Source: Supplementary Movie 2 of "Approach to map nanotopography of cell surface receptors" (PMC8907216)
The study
The authors develop a way to map receptors in 3D on the surface of T cells by single-molecule localisation microscopy. Suspension cells must be held close to the glass for this, so they compare ways of coating coverslips, including poly-L-lysine (PLL), the usual choice, and glycine.

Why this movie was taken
It shows a live cell landing on glycine-coated glass; a companion movie shows PLL. The cells are human Jurkat T cells expressing the surface receptor CD4 fused to GFP; the Methods say CD4-knockout Jurkat cells were transfected with CD4-GFP about 24 h earlier. The signal (greyscale, brighter where there is more CD4-GFP close to the glass) is from TIRF microscopy, which lights only a thin layer next to the coverslip. Single panel after a title card, 37 °C, 1 frame per second, played 15 times faster than real time. The printed clock appears to be min:s and reads 19:12 at the end. Scale bar 5 µm. The sequence was corrected for photobleaching, and brightness and contrast were adjusted.

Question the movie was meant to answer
What does the cell's contact with glycine-coated glass look like, how is the CD4-GFP signal distributed across it, and does this change over time?

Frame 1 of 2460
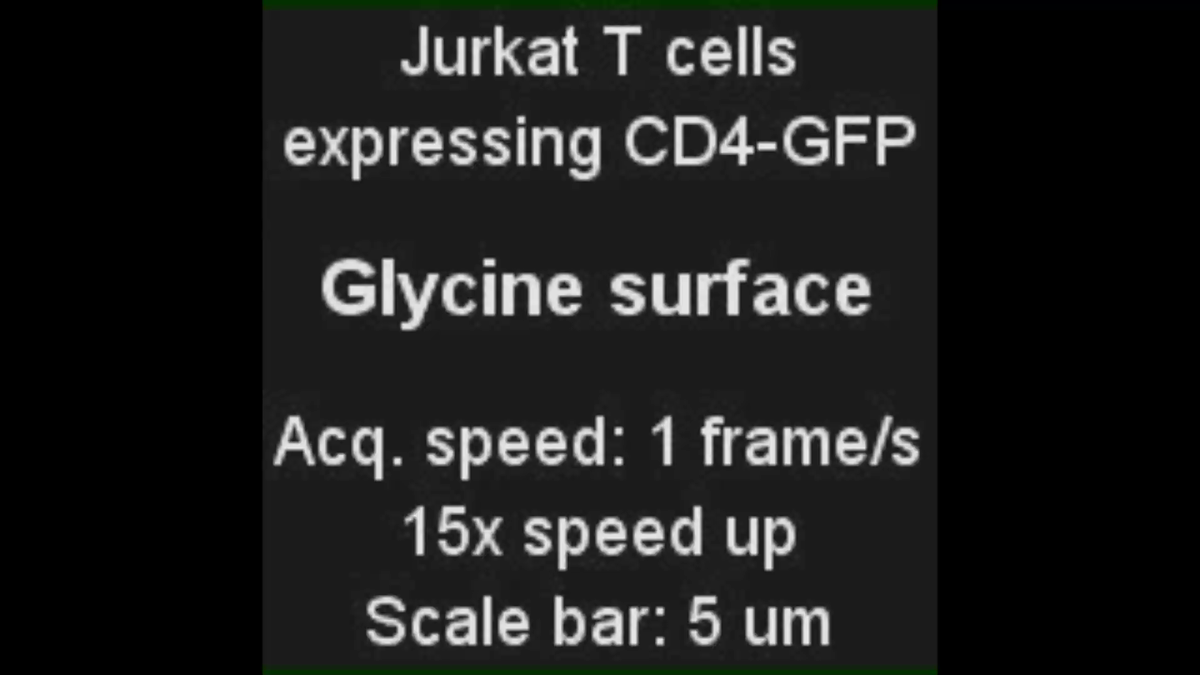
A Jurkat T cell is a human leukaemic T cell that normally lives in suspension, its surface thrown into actin-supported microvilli and ruffles rather than stretched flat. CD4, a single-pass membrane glycoprotein, serves as a co-receptor: its outer domains bind MHC class II on an antigen-presenting cell, while its cytoplasmic tail carries the kinase Lck to the T-cell receptor. In other studies of resting T cells, several receptors, CD4 among them, have been found enriched on microvilli, so flattening the membrane could erase the very topography the authors want to map.

The experiment asks how a coated surface shapes this membrane. PLL is a polycation that grips the negatively charged glycocalyx strongly and can make T cells spread; glycine is a small zwitterion, so it probably holds the cell more gently. Because TIRF excitation fades within roughly 100–200 nm of the glass, CD4-GFP brightness will report both how much receptor is present and how close the membrane lies. Scattered spots would suit contact through protrusion tips, a broad even sheet a flattened membrane.

No cell is visible yet: this frame is only the title card, naming CD4-GFP Jurkat cells and the glycine surface, so the state of contact remains unknown.

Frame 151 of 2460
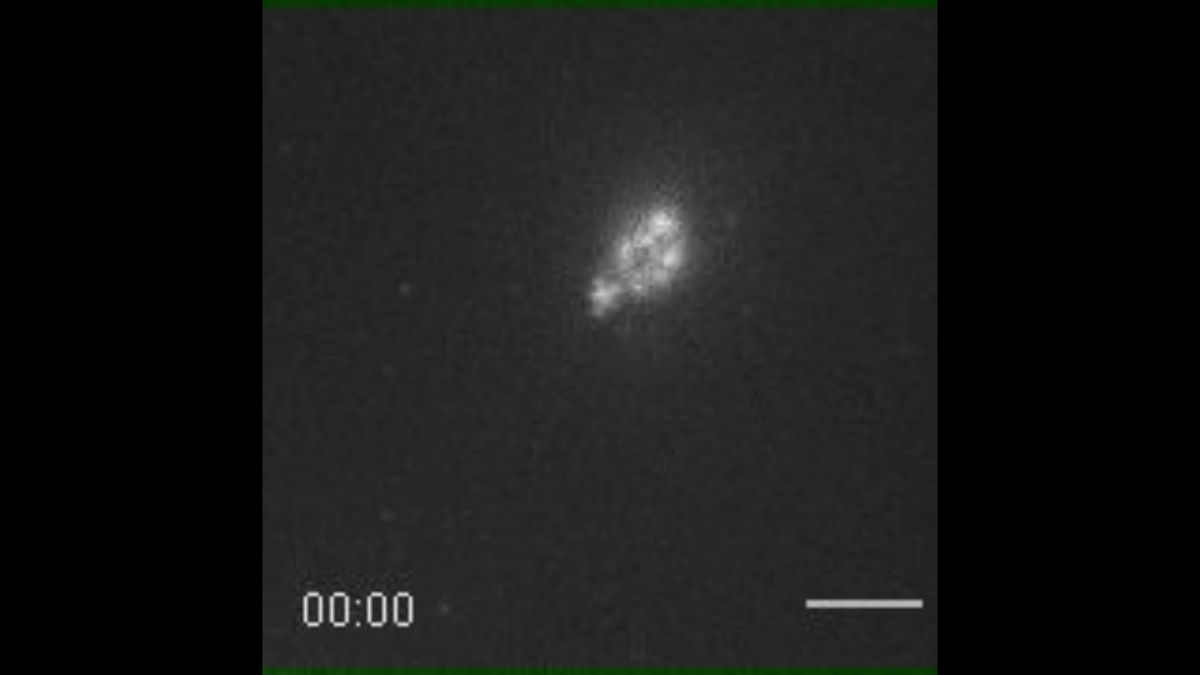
The T cell has just touched the glycine-coated glass and is resting on only a small part of its surface. At clock zero the CD4-GFP footprint is about 6 µm long and 3 µm wide, while a Jurkat cell is typically 10 µm or more across, so most of the body probably still arches above the thin lit layer. The faint haze around the footprint probably comes from that overhanging membrane.

Within the contact, CD4-GFP forms bright patches with dimmer gaps, plus a small lobe extending from one end. This favours a rough membrane touching through microvilli or ruffles over a flattened sheet, and the lobe may be a ruffle or a cluster of protrusions that reached the glass beside the main contact. A single time point cannot separate close membrane from locally concentrated CD4, and the patches are too coarse to resolve individual microvilli. The first touch itself was not captured, so whether this contact spreads remains open.

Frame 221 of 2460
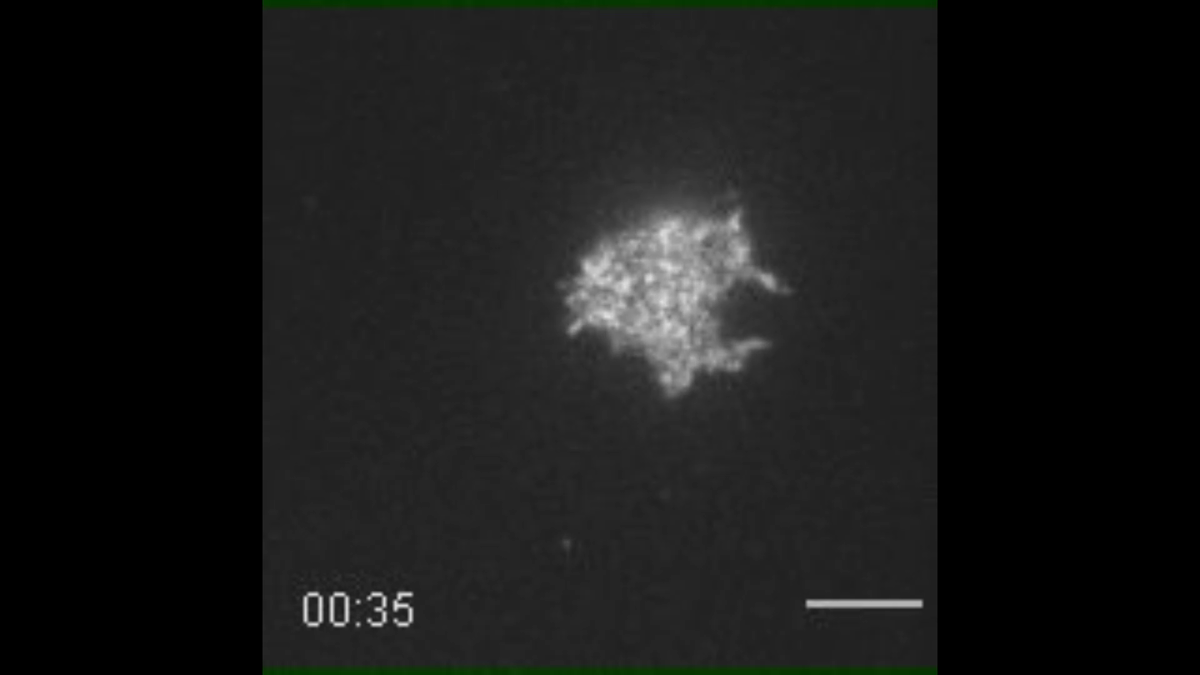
The T cell is rapidly enlarging its contact, and protrusions reach the glass ahead of the cell body. CD4-GFP first appears as isolated spots beyond the main footprint. By 17 s, rods about 2.5 µm long lie beside and below it, one separated by a dark gap where the intervening membrane is still too high to be lit. The spots probably mark tips touching first, before the shafts lay down. The rods are long for lymphocyte microvilli, so filopodia or ruffle edges seen side-on are also possible.

By 30–35 s the membrane has bridged that gap, and the footprint is roughly 8–9 µm across, with an unlit bay remaining between two projections. Actin-driven extension and passive zippering onto the glass could both do this; CD4-GFP alone cannot tell them apart.

CD4-GFP stays finely mottled across the enlarged contact, so spreading has not produced an even sheet. The fast growth also shows that even glycine, if a gentler hold, does not keep the contact small.

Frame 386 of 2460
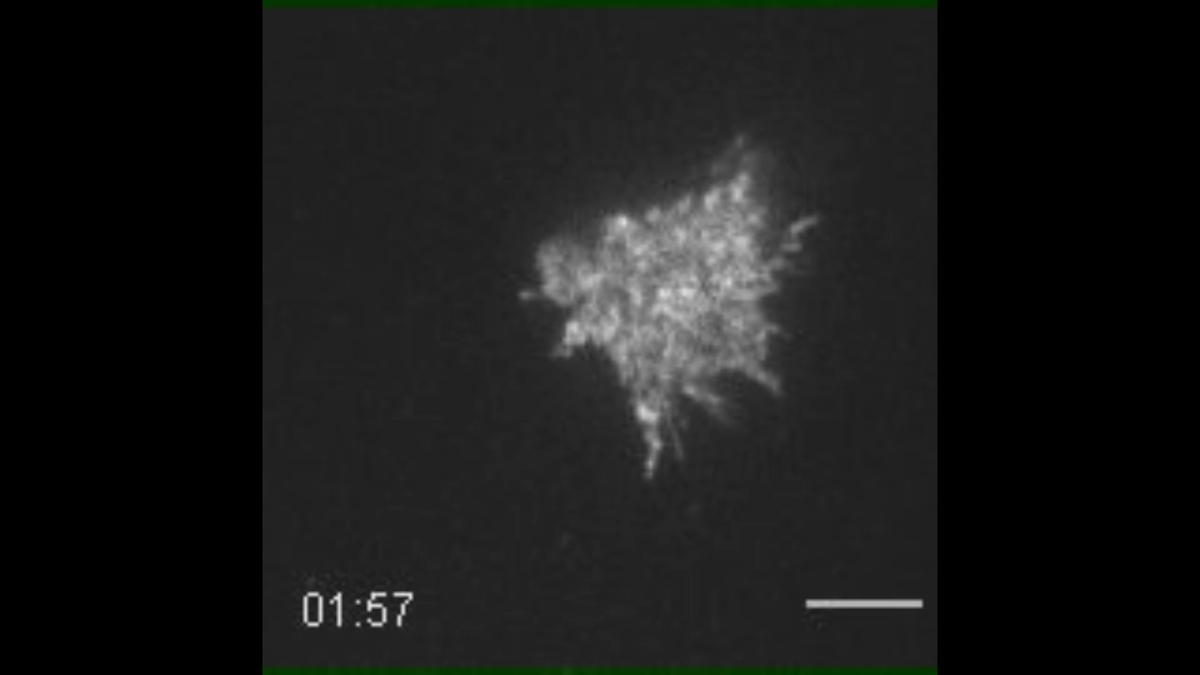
The T cell is no longer simply spreading; it now extends its contact in some places and withdraws it in others. By 50 s CD4-GFP membrane has filled most of the bay, leaving short spikes along that margin. A lobe then reaches out from the opposite side to the haze, extending about 2.5–3 µm by 1:02, hooking sideways by 1:15 and broadening by 1:30. By 1:45 it has narrowed to a taper while its tip stays in nearly the same place, with fine strands beside it at 1:57. The tip is probably held to the glass while the membrane between attachments retracts or lifts out of the lit layer.

Meanwhile, one corner extends and a rounded lobe replaces a cluster of spikes. Such local reversals favour active actin remodelling over passive zippering alone, though actin is unlabelled. CD4-GFP remains mottled in the core and reaches the protrusion tips. From about 1:30 the middle of the contact is roughly a fifth brighter than the margin. Most simply, the ragged edge is still settling onto the glass, though more CD4 in the middle is possible.

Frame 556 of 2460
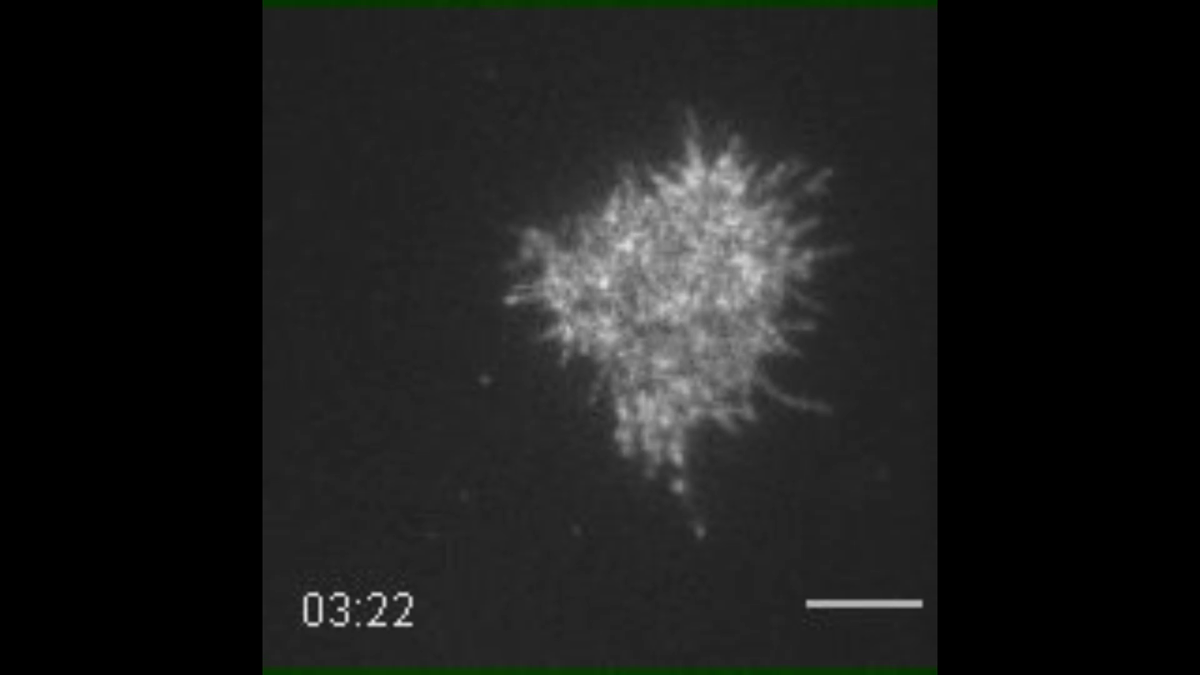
The T cell is switching from broad lobes to a fringe of thin protrusions while its contact area grows by about a third. At the upper corner, membrane swells into a rounded lobe by 2:25, but by 2:40 spikes stand there, ending close to the lobe's former edge. They are probably retraction fibres, held at their tips as membrane between them withdrew or lifted. Elsewhere, spikes extend past the old margin, and one curved filament persists throughout, its tip ending about 2 µm farther out, which fits filopodia-like growth.

The lower projection widens, narrows and widens again, showing that its earlier taper was reversible. At 3:22 CD4-GFP spots lie beyond its earlier reach, so they more likely mark a new protrusion touching intermittently than membrane left behind.

The main footprint is now roughly 11 µm across and less angular. CD4-GFP remains mottled across it and present along the spikes, and the brighter middle fades toward the level of the margin as the edge settles, which argues against stable central sorting. Repeated lobe-to-spike changes probably reflect a shift from branched to bundled actin, although actin is unlabelled.

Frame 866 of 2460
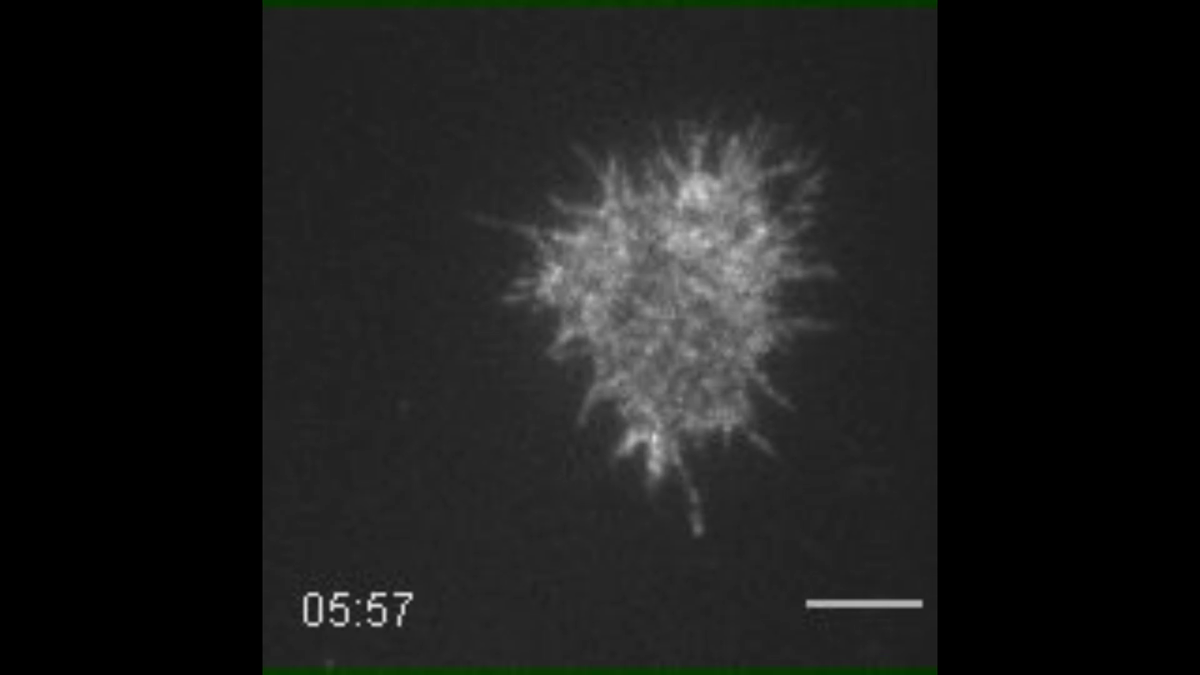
The T cell reaches its widest contact and then begins to draw in. The dense footprint gains roughly another 15% in area, to nearly 12 µm across at about 4:30, and is back near its starting size by 5:57, while its edge keeps turning over. At the left corner, membrane fills a blunt lobe by 4:15, and spikes replace it by 4:40, repeating the earlier lobe-to-spike sequence. Withdrawal now slightly outpaces extension, probably through continued actin remodelling and limited adhesion.

The outlying CD4-GFP spots at the lower projection prove to belong to one thin protrusion. Its tip stays in place for over 2.5 minutes while its shaft fades and reappears, so the tip is probably anchored and the shaft drifts in and out of the lit layer. Meanwhile, the long curved filament on the opposite flank disappears by 4:40, having retracted or lifted, so attachments differ in lifetime.

CD4-GFP remains mottled and reaches the spike tips. The centre, earlier the brighter part, falls about a tenth below the margin from about 4:00. Slightly raised membrane or less CD4 there would both do this, and the difference is too small to call sorting. The smoother texture at 5:32 is probably defocus, not flattening.

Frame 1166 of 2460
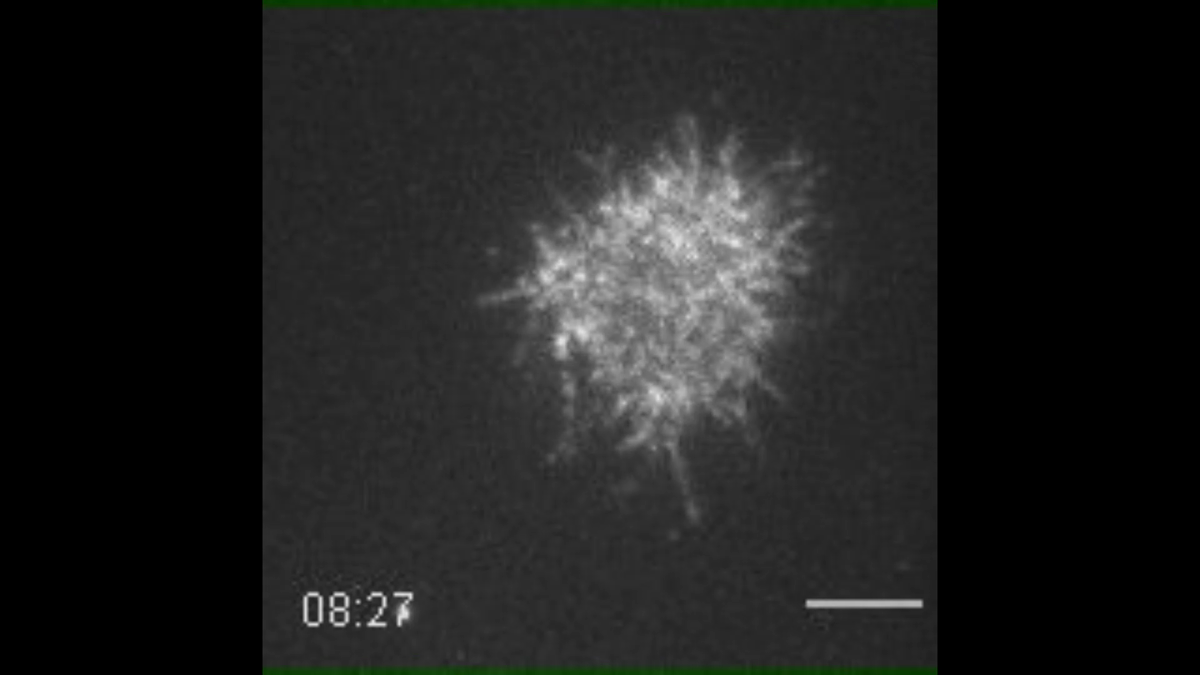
The T cell draws in slowly, losing about a tenth of its contact area to end between 10 and 11 µm across, while remodelling the edge into a rounder outline. The lower projection splits into thin spikes by 6:22, and most of these fade or withdraw by 8:27. One keeps its tip within about 1 µm of the same place, extending that attachment to over 5 minutes, so a few firm anchor points coexist with short-lived ones. On the right flank a filament stands out from 6:02 and lengthens to about 5 µm beyond the margin by 7:45–7:50, then is shorter, which fits filopodia-like probing.

On the lower left flank, a rod about 4 µm long lies on the glass at 7:50, membrane fills the recess beside it by 8:02, and a beaded strand about 5 µm long stands near the same place at 8:27, probably a protrusion or ruffle edge touching at intervals.

The dimmer central patch is clearer from about 6:22 to 8:02, then largely fills with mottled CD4-GFP by 8:27, which argues against lasting exclusion of CD4. The membrane may have risen and settled again, but CD4 could also diffuse back into so small a patch. The contact now shows short, bright ridges throughout, so after more than 8 minutes it still looks rough rather than evenly flattened.

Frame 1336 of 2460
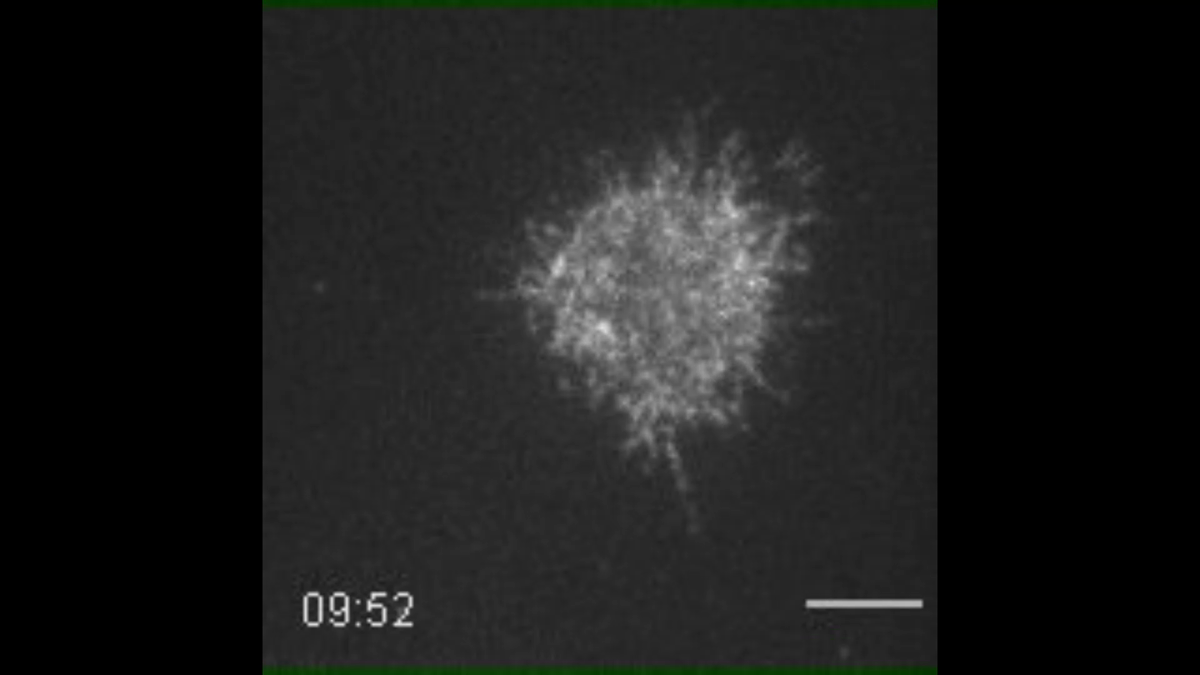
The T cell continues to draw its dense contact in slightly, to roughly 10 µm across, and leaves thin protrusions outside it. By 9:52 the upper left margin is a smoother arc with faint spikes beyond it, and on the upper right a cluster of CD4-GFP spots lies detached from the footprint. Membrane between these attachments has probably retracted or lifted, perhaps under cortical actomyosin tension, which is unlabelled.

Attachment lifetimes still differ widely. The beaded strand is gone by 8:42, and a filament of roughly 4–5 µm on the same flank appears at 9:10 but not at 8:55 or 9:25. The lower protrusion nearly fades at 8:55, then returns with its tip still within about 1 µm, extending that anchorage beyond 6 minutes.

The centre is about as bright as the margin near 9:00, then slightly dimmer again by 9:52, so its dimness comes and goes. CD4-GFP looks smooth at 9:47 and finely mottled at 9:52, a switch within seconds that points to focus rather than flattening. Where the view is sharp, the mottle is no weaker than before, so the contact has stayed uneven. Bright marginal patches at 9:37 have dimmed or shifted by 9:52, so they probably reflect moving ruffles or membrane height rather than stable CD4 domains.

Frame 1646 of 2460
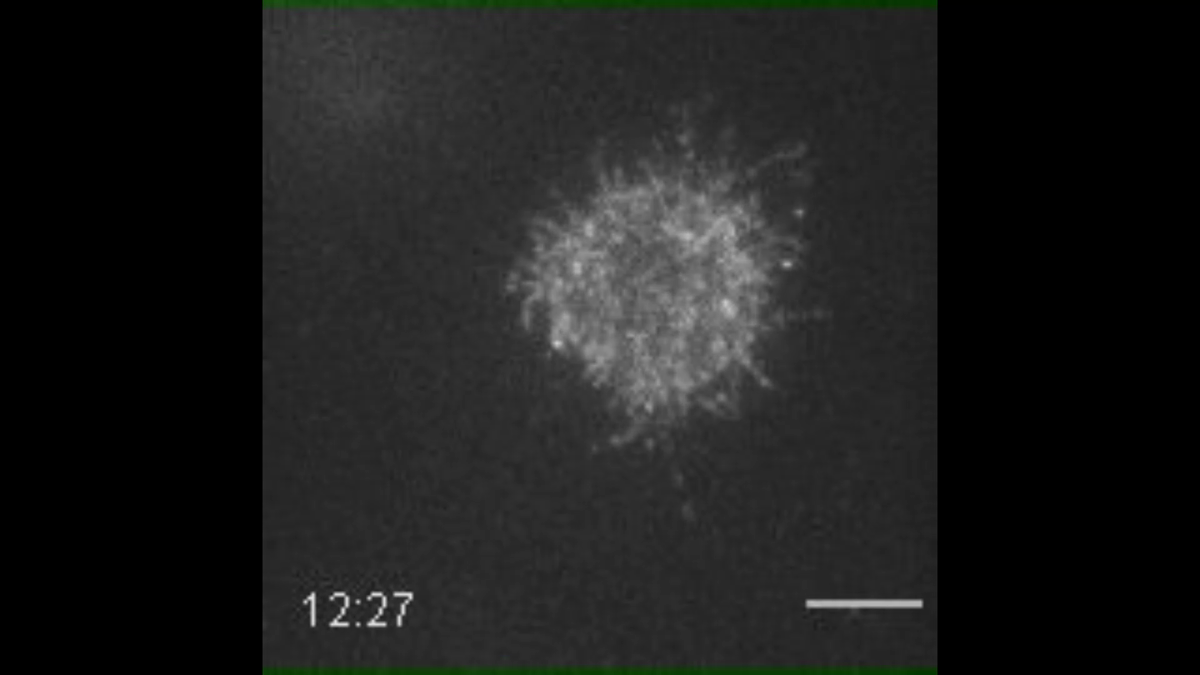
The T cell has nearly stopped drawing in: its dense contact loses only about a twentieth of its area, stays about 10 µm across and becomes rounder as the tapered base of the lower projection withdraws. Extension and retraction are probably close to balance.

The lower protrusion is clear at 10:45 and 11:10, then breaks into faint spots by 12:27. Its tip is still within about 1 µm of its old site, so that anchorage now exceeds 9 minutes. A thin filament on the right flank also persists throughout, a second long-lived hold. Two bright CD4-GFP spots beyond that flank at 12:27 may be protrusion tips or membrane left behind.

CD4-GFP is smoother around 11:25–11:35, probably from defocus, but mottled again by 12:02, so the contact has not flattened. The centre is again slightly dim without clear sorting. A diffuse glow enters beside the cell from about 11:45, is brightest near 12:05, and has shifted several micrometres and faded by 12:27. It is probably a second cell drifting just above the glass, with no sharp contact of its own yet.

